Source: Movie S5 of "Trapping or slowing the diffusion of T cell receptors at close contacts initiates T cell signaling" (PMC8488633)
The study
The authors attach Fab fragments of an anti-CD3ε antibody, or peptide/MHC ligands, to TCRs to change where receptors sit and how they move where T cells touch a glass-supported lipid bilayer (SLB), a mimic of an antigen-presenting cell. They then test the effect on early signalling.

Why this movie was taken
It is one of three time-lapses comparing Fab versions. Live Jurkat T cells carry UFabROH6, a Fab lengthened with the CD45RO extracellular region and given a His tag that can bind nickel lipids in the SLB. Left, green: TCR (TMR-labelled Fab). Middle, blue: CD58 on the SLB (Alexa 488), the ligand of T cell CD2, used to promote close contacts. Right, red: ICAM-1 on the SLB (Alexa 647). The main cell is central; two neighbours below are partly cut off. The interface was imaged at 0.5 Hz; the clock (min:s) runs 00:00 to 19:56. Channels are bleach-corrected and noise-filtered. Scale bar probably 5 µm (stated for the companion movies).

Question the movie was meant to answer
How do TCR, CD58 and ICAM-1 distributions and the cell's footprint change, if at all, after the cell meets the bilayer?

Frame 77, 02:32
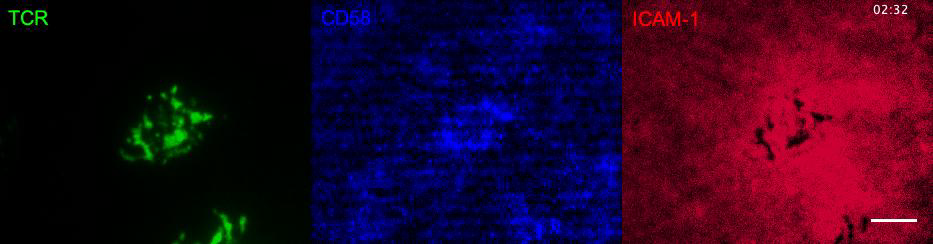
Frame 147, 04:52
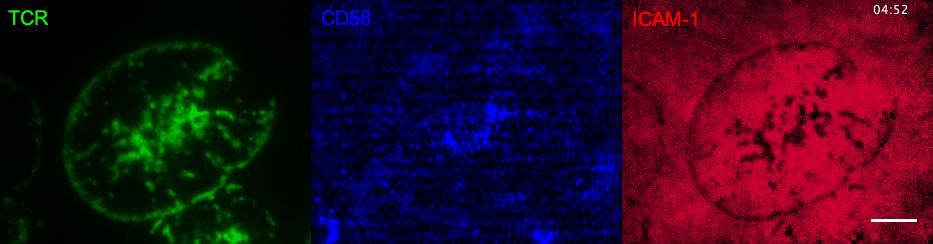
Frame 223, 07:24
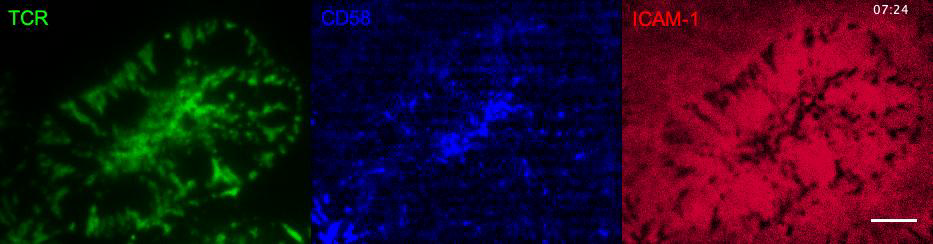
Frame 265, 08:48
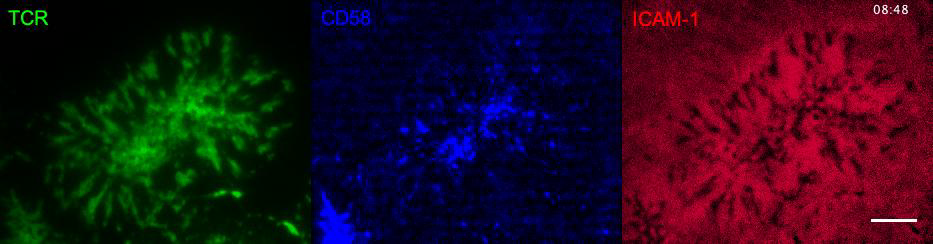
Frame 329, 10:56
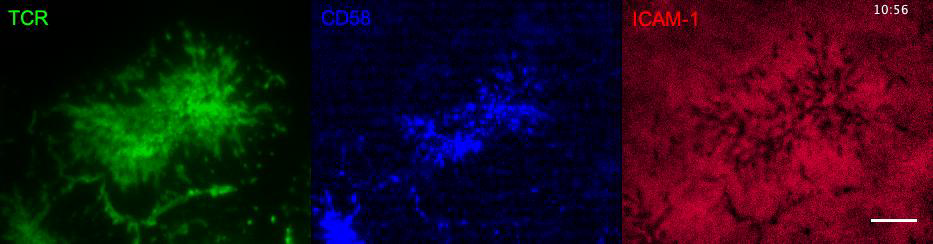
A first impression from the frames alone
The two late centres lie close to two of the first footholds. Seen: by 01:42 the cell has a small cluster at its lower left, a larger one in the middle and one at its upper right that becomes a triangle. By eye, the late lower-left lobe and the late TCR focus lie within about 1-2 µm (if the bar is 5 µm) of the first and third, and the largest early cluster lies in the bridge between them. CD58 is already two-part at these places by about 05:40, before most inward transport. Inference: early anchored clusters may fix where later flow converges, instead of the centres being set by cell geometry during contraction. The notes treat the two centres as a late result of flow.

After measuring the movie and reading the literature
Two late receptor centres: weak link to footholds
In the one T cell that can be tested, two late receptor centres line up along a contact band already present by about two minutes, but the first receptor footholds predict the final receptor pattern no better than chance, so they cannot be said to set it.

The decisive test, many cells with bilayer-tethered Fab, cannot be run: only 1 cell is fully visible. In that cell the main available test went against the idea that first TCR footholds place the late centres.

What is seen. Soon after landing the cell has TCR patches at lower left, middle and upper right. Late TCR and CD58 form a two-lobed band. The lower-left TCR lobe lies 1.1 µm from its foothold, but the upper-right focus lies 2.4 µm from its own; CD58 lobes lie 1.6 and 1.3 µm away. Stripes of high TCR, high CD58 and low ICAM-1 run through both regions from the first two minutes to the end, and CD58 has two peaks along the axis by frame 60. Later traffic adds most of the signal: TCR at the late upper-right focus doubles between frames 200 and 400, and motion converges on a ring round the existing band. Drift is too small to matter.

What went against it. Once the shared centre is removed, the early TCR map predicts the late one no better than rotated copies (13-15 of 35 as good), although the same test succeeds from frames 165-178. The brightest foothold dims and ends near the median of the contact. Late centres are no nearer to footholds than random points are (P=0.99 TCR, 0.90 CD58 at frames 45-60). Early CD58 does predict late CD58 (r 0.41-0.59), but about the early-contact centre a 180° turn fits as well, so the evidence is for a shared axis, not two fixed sites. Shape could supply that axis: the footprint points at 25-31°, the pair at 30°; geometry predicts the upper-right focus better and the lower-left one worse than footholds do. In the untethered movies 0 of 2 repeat it. Of two cut-off neighbours, one keeps its CD58 site and one loses its footholds.

The paper reports centripetal TCR and CD58 movement and central clusters, and plots early contact area and segregation but not position. The nearest opened work shows actin flow slowing toward the centre and altered by trapped TCR clusters in Jurkat cells; multifocal synapses are also known.

My reading: in this cell an elongated CD58-rich band is in place early and later traffic adds along it. That the band, or any foothold, causes the location is untested. A useful next step is many tethered-Fab cells, comparing early CD58 axis, footprint axis and late centres, with actin or centrosome labelled.

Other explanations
Not mutually exclusive.
(1) Cell shape sets both early contact and late axis, about 45%. For: footprint long axis 31° (frame 150) and 25° (168-184) versus 30° for the pair; the medial-axis end at frame 168 predicts late UR TCR at 1.45 µm versus 2.4 µm from the foothold; the CD58 match also fits after a 180° turn. Against: misses LL by 2.9 µm versus 1.1 µm; predicted ends move outward with spreading while the LL stripe stays; late pair midpoint is 2.0 µm from the footprint centre.
(2) Chance proximity of TCR footholds, about 50%. For: dense footholds, ten peaks in 34.6 µm², P=0.99; TCR map at chance. Against: continuous stripes; few rotated late pairs match as well (TCR 3%, CD58 17%).
(3) Individual early TCR clusters fix the convergence sites, about 10%. For: LL and UR stripes; removing LL or UR from the early map lowers the correlation, removing MID raises it to 0.32 (still 4 of 35 rotations as good); lower-left neighbour. Against: MID dims, UR drifts, TCR test fails, lower-right neighbour, S6, S7.
(4) Pushing neighbours or the upper-right notch place the UR centre, about 15%. The legend says cells push each other; not separable.
(5) Drift or display artefact, under 5%.

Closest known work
Nearest opened: PMC2912367 (passages), Jurkat cells on anti-CD3ε bilayers. Same: actin flow carries TCR clusters inward and slows toward the centre; trapped clusters alter actin velocity. Differs: physical barriers trap clusters; no early-to-late position comparison in the passages read. 
PMC8488633 (opened, source): central accumulation and transport, no positional link.
PMC4923147 (opened, review): centre reached by actin flow, then dynein and microtubules to the MTOC.
PMC12993941 (opened): F-actin foci at initial contacts; mobile ligands give one centre, immobile ICAM-1 a multifocal synapse.
PMC3421155 (opened): cites multifocal synapses with dendritic cells.
PMC12936205, PMC10036606 (search abstracts only).
Left as new: one cell with a two-lobed CD58 band whose axis is present by 2 minutes.

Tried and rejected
My first reading leaned on the stripes; the rotation test went against TCR footholds, so the interpretation is now "not supported". Nearest-foothold distance cannot discriminate because footholds are dense. Peak tracking is not proof of identity: other early clusters end in the LL and UR peaks. First ellipse fits were distorted by cropping, replaced by a check. CD58 rise is only indicative (clipping, bleach correction). The early CD58 signal is faint over compressed background. Scripts in checks gave no usable result.

